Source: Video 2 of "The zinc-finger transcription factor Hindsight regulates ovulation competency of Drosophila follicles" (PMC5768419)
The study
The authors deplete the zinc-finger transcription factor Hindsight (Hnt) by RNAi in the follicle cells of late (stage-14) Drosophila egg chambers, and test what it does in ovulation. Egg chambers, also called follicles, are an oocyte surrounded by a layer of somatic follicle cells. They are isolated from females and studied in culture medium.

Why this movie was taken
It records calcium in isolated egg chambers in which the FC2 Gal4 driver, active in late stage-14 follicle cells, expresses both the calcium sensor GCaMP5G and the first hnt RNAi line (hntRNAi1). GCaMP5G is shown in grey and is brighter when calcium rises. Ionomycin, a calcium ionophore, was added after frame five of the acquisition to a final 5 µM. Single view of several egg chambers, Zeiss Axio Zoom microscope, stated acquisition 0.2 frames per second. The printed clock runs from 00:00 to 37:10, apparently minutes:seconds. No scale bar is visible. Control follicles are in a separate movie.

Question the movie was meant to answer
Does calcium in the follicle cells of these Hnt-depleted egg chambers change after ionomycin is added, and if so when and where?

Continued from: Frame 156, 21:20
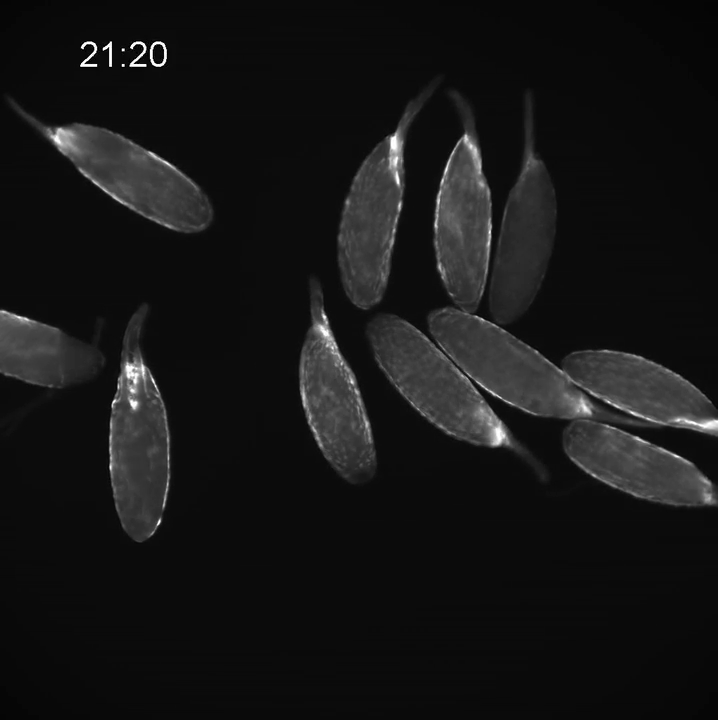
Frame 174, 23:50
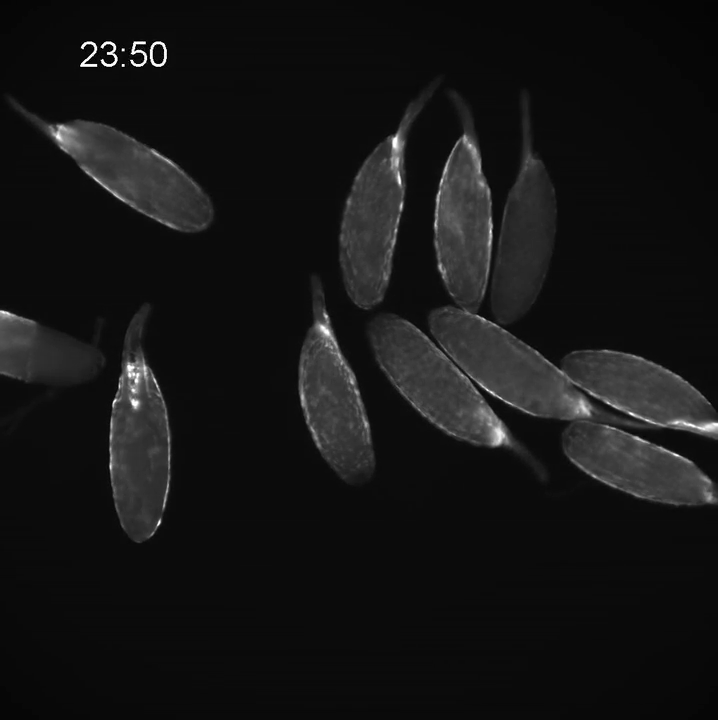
The follicle-cell layer of the cut-off follicle is now retracting quickly, exposing more of the smooth, dim egg surface. Its edge moves back about a fifth of a typical follicle length in two and a half minutes, roughly four times its earlier speed, while the egg's visible tip and the thin projection beside it stay still. A layer freed at one end could shrink by elastic recoil, or through myosin contraction driven by raised calcium; the frames cannot tell which.

Which end is being bared matters but is uncertain. If the thin projection and a second filament farther back are dorsal appendages, the bared end is anterior and this is probably peeling after damage, since normal rupture starts posteriorly. If they are attached debris, the blunt outline would also fit a posterior pole, and this could be rupture. In other work octopamine-induced rupture takes about 13 minutes (PMC4608792), so the pace does not exclude that.

Elsewhere calcium stays raised but keeps sagging slowly, with slight softening of the turned follicle's body spots. The third upper follicle shows only its weak rim, and the other follicles show no rupture.

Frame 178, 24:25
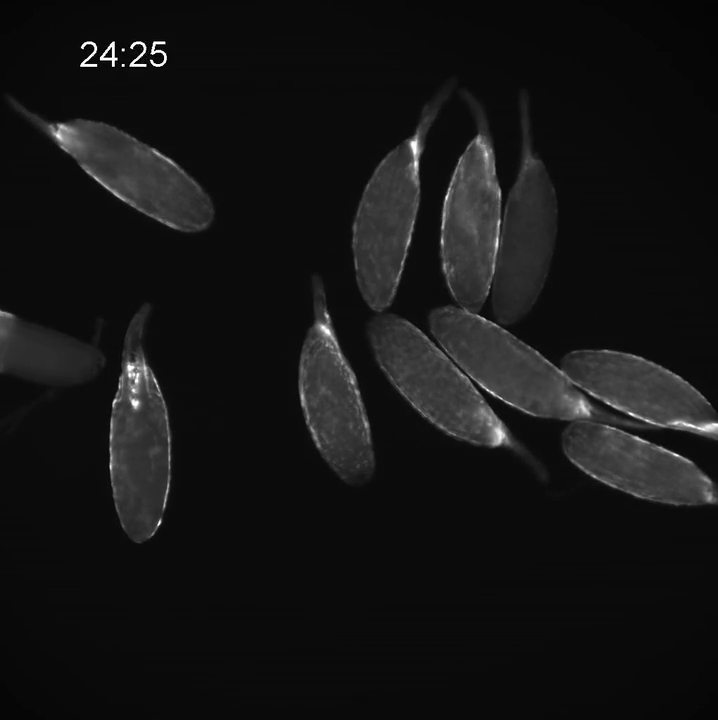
The follicle-cell layer of the cut-off follicle keeps retracting, and faster than before. Its edge moves back about as far in 35 seconds as it did in the previous two and a half minutes, leaving only a sliver of bright layer in view. The egg tip and thin projection stay in place, so the sheet is sliding over a stationary egg. The speed-up could mean that the sheet has slipped past the egg's widest part, or that its last attachments have given way; elastic recoil and active contraction both remain possible. Peeling after damage and rupture would both look like this while the end being bared is uncertain.

The outermost upper follicle shifts toward the middle one by 24:00 and probably rolls, shortening the anterior GCaMP5G streak in view. The middle follicle shifts the same way between 24:15 and 24:25, perhaps because their dorsal appendages are touching. Neither movement indicates a calcium change.

The other responding follicles show no new calcium change in this short time; the third upper one keeps only its weak flank strip, and none of the other layers ruptures.

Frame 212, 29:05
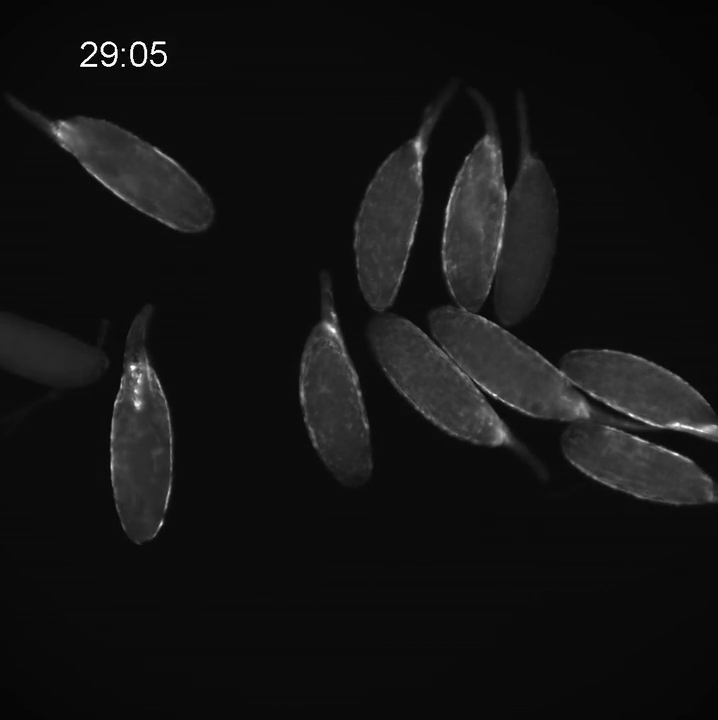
The cut-off follicle's layer has slid off all of the egg in view by about 24:50, leaving a smooth, dim surface without a bright rim. The visible part of the retraction thus took about eleven and a half minutes, accelerating throughout; whether the layer detached completely is hidden beyond the field.

This bare egg shows roughly how bright yolk and eggshell are without GCaMP5G. The third upper follicle's body is nearly as dim, but unlike the bare egg it keeps fine bright points along its rim and a brighter anterior end. It therefore has a follicle-cell layer that responded weakly, probably because it carries little sensor.

The bare egg also fades by about a tenth in these minutes, as do the bodies of the other follicles, so bleaching can account for the slow body decline. Anterior GCaMP5G falls faster, notably in the upper-left and lower right-edge follicles, where calcium extrusion or sensor leakage may add to it; the lower-left anterior cells stay brightest. The turned follicle pivots slightly further, and its posterior third fades toward bare-egg brightness. No other layer visibly ruptures, after about 20 minutes of raised calcium.

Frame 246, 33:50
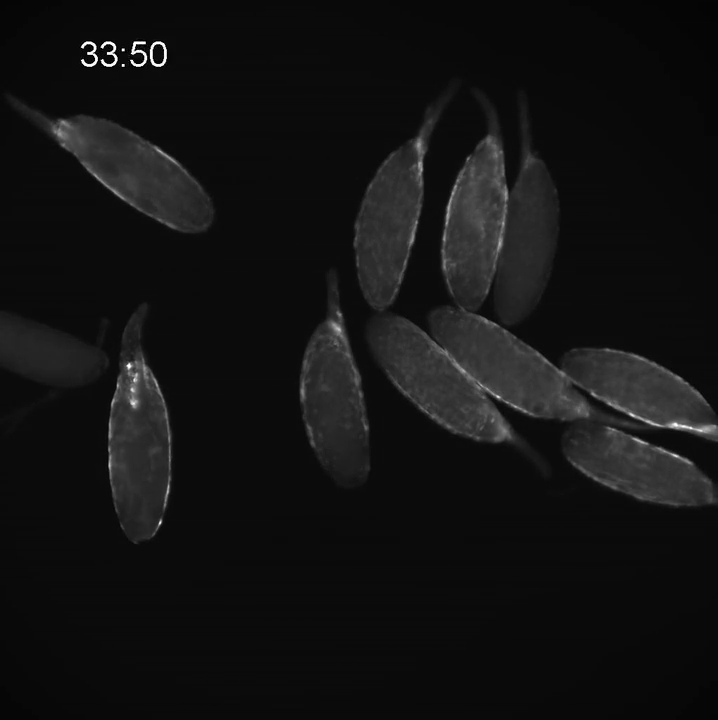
The follicle cells keep raised calcium for nearly five more minutes, with no new rise and only a slow decline at the anterior end. Flank GCaMP5G barely changes, and body signal falls no more than the bare egg does, so bleaching is enough to explain it. More than 20 minutes after the broad response, ionomycin entry still appears to offset pumping, or the sensor remains near its ceiling. Around the appendage bases the signal falls slightly further in the upper-left and turned follicles and the central pair. Calcium extrusion or gradual sensor leakage could add to bleaching there. The lower-left anterior cells remain the brightest, as a beaded row, so cells still differ in how much calcium or sensor they hold.

The turned follicle keeps pivoting slowly around its posterior end. Its posterior third has gradually lost its rim and now matches the bare egg, with a few faint spots left. That could be a tilt out of focus, or posterior cells losing sensor or being lost; no sharp layer edge moves back, unlike in the cut-off follicle, so I would not call it rupture. The other layers also stay closed: sustained calcium has not visibly released an oocyte from them in this time.

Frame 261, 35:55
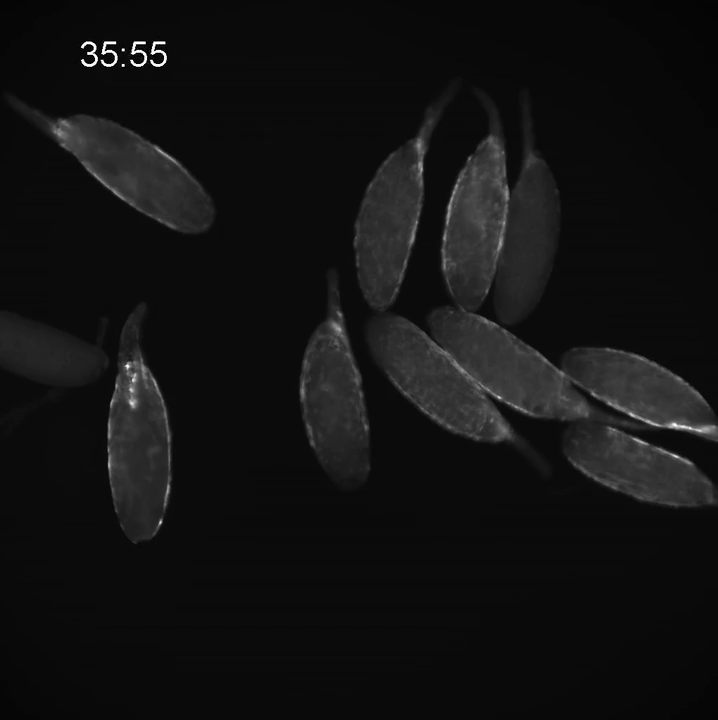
The follicle cells simply hold their calcium plateau for another two minutes: body and flank GCaMP5G stays level in the responding follicles, with no new rise or spread. Ionomycin entry therefore still seems to match pumping, or the sensor remains near its ceiling. The lower-left anterior cells keep their beaded signal, at most slightly dimmer, and the slow anterior decline elsewhere is now too small to tell from flicker between frames. The steady flanks also make bleaching alone a poor explanation for the earlier anterior losses, since it should have dimmed these cells too; local calcium extrusion or sensor leakage fits better.

The turned follicle's soft posterior end looks the same and no layer edge retreats there, which further favours tilt or weak signal over rupture. The other intact layers also stay closed. Hnt-depleted cells can thus sustain a calcium rise when Oamb is bypassed, but this movie alone cannot say whether the response is as strong or as fast as in controls.

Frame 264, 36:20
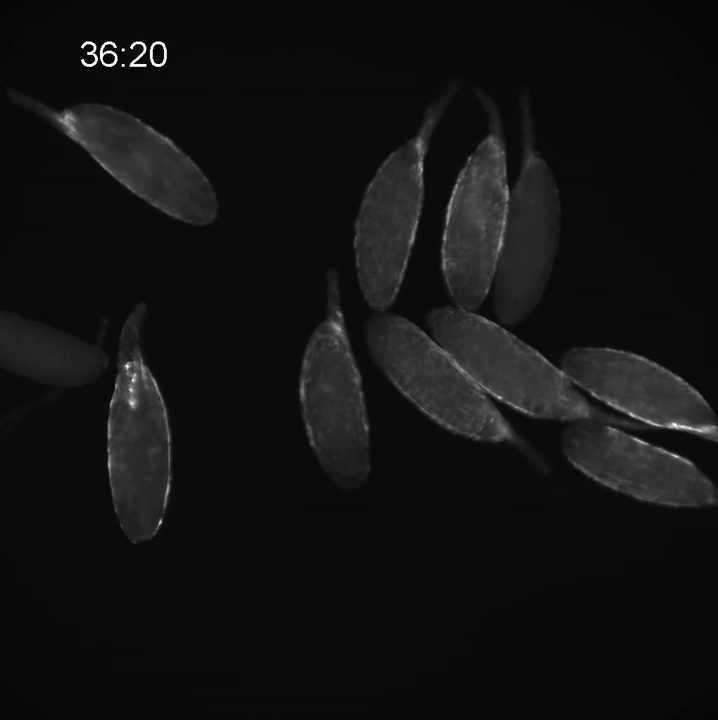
The follicle cells show no new calcium change; the one clear event is that the upper-left follicle rolls on the dish. Over about 25 seconds its body shifts sideways in small steps and the short bright streak of GCaMP5G on one flank shrinks, then merges into the ordinary rim. The anterior signal gathers into a more compact patch at the appendage base. These changes accompany the movement, so they mostly reflect different cells turning edge-on, not calcium falling in the flank or rising anteriorly. The patch also shows that some anterior cells there still hold sensor and raised calcium, although much less brightly than at 12:45.

Its neighbours and the bare egg stay still, arguing against bulk flow. Local settling is likely; a change in tension within the layer is possible but unproven. The rim stays continuous around the posterior end, and no other layer ruptures.

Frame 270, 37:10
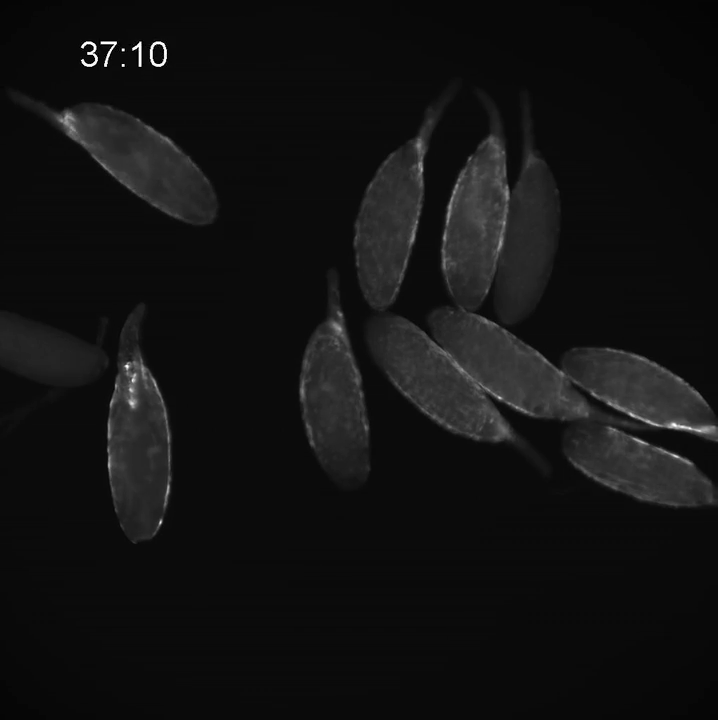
The follicle cells end the recording with calcium still raised: body, flank and anterior GCaMP5G change no more than the flicker between frames. The upper-left follicle has nearly stopped rolling and keeps its compact anterior patch, so its last changes came from the turn rather than from a new calcium response.

The level is well below its peak, however. About a third of the signal gained across the field since just before the broad rise remains nearly 28 minutes later. The bare egg faded by about a fifth from 24:50, so bleaching contributes; calcium extrusion, sensor leakage and the cut-off layer's departure from view can explain the rest. Ionomycin entry probably still partly offsets pumping, although damaged cells unable to clear calcium would look similar.

Across the movie, Hnt-depleted cells raised calcium first in brief, scattered episodes, then broadly from about 08:05 to 11:05, often in the body before the anterior end. Their calcium can therefore rise when Oamb is bypassed; comparing strength and timing needs the control movie. Apart from the cut-off follicle, no layer visibly ruptured, but this is too short to judge rupture competence.

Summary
In ovulation, as known from other work, octopamine acts through Oamb to raise follicle-cell calcium, which activates Mmp2 and ruptures the posterior layer (PMC4608792); Hnt promotes expression of Oamb and of posterior Mmp2 (PMC6065002). Ionomycin bypasses Oamb by carrying calcium across membranes.

At 00:00 the Hnt-depleted follicles had dim bodies, but most had strong GCaMP5G signal around the appendage bases. Brief, scattered body rises followed until about 03:35, and by 08:15 the anterior signal had largely faded, follicle by follicle. From about 08:05 to 11:05 calcium rose in nearly all follicles, often in body cells before anterior ones, probably as ionomycin entry outran pumping. The signal peaked near 12:45–13:20 and then sagged: at 37:10 about a third of the field's gain remained, with anterior cells losing most. A bare egg faded by about a fifth after 24:50, so bleaching explains part of this.

The cut-off follicle's layer began drawing back at about 13:20 and had left the visible egg by 24:50. No other layer visibly ruptured.

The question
Yes: calcium rises, but late. If addition was near 00:25, the broad rise began about eight minutes later. Frame 09:25 shows body cells lit in several follicles while most anterior ends remain dim; 12:45 shows body, rim and anterior signal together; 37:10 shows it lower but still above the pre-rise level. The third upper follicle responds only weakly, along its rim and anterior flank, and probably carries little sensor.

Brightening at 00:10–00:20 preceded the drug, so early rises cannot all be assigned to it. In the companion movies the broad rise is half complete at about 08:40 in controls and 07:05 with the second RNAi line, against about 10:05 here. All three responses are therefore delayed by minutes, and the two RNAi lines fall on either side of the control, so timing gives no consistent sign that Hnt loss blocks or slows ionomycin-driven calcium. Strength cannot be compared safely without matched scaling. One control follicle in view sheds its layer from the posterior end by about 21:00; too little time passed here to judge rupture.

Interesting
1. Anterior cells lose signal before the broad rise, then regain it. They may start with high calcium, perhaps from isolation, and clear it before ionomycin overwhelms pumping. I am confident of the loss and return, but not of the cause. A vehicle-only movie with a calcium-insensitive red reporter would separate calcium from expression, leakage and movement.

2. Body cells often respond before anterior cells, and follicles differ by minutes. Pumping, buffering or drug access may vary regionally; the upper-left follicle is an exception, responding from anterior to posterior. Confidence is moderate. Rapid perfusion, confocal imaging and SERCA or plasma-membrane pump inhibition would test this.

3. The cut-off follicle's layer slides over a stationary egg for more than eleven minutes, starting after its own calcium rise and accelerating throughout. This pace is close to that of normal rupture in other work, about 13 minutes (PMC4608792). If the bared end is anterior it is probably peeling after damage; if posterior it could be rupture. I am sure it slides, but not which end or what drives it. Imaging whole follicles, and wounding layers with and without ionomycin or a myosin inhibitor, would distinguish these.

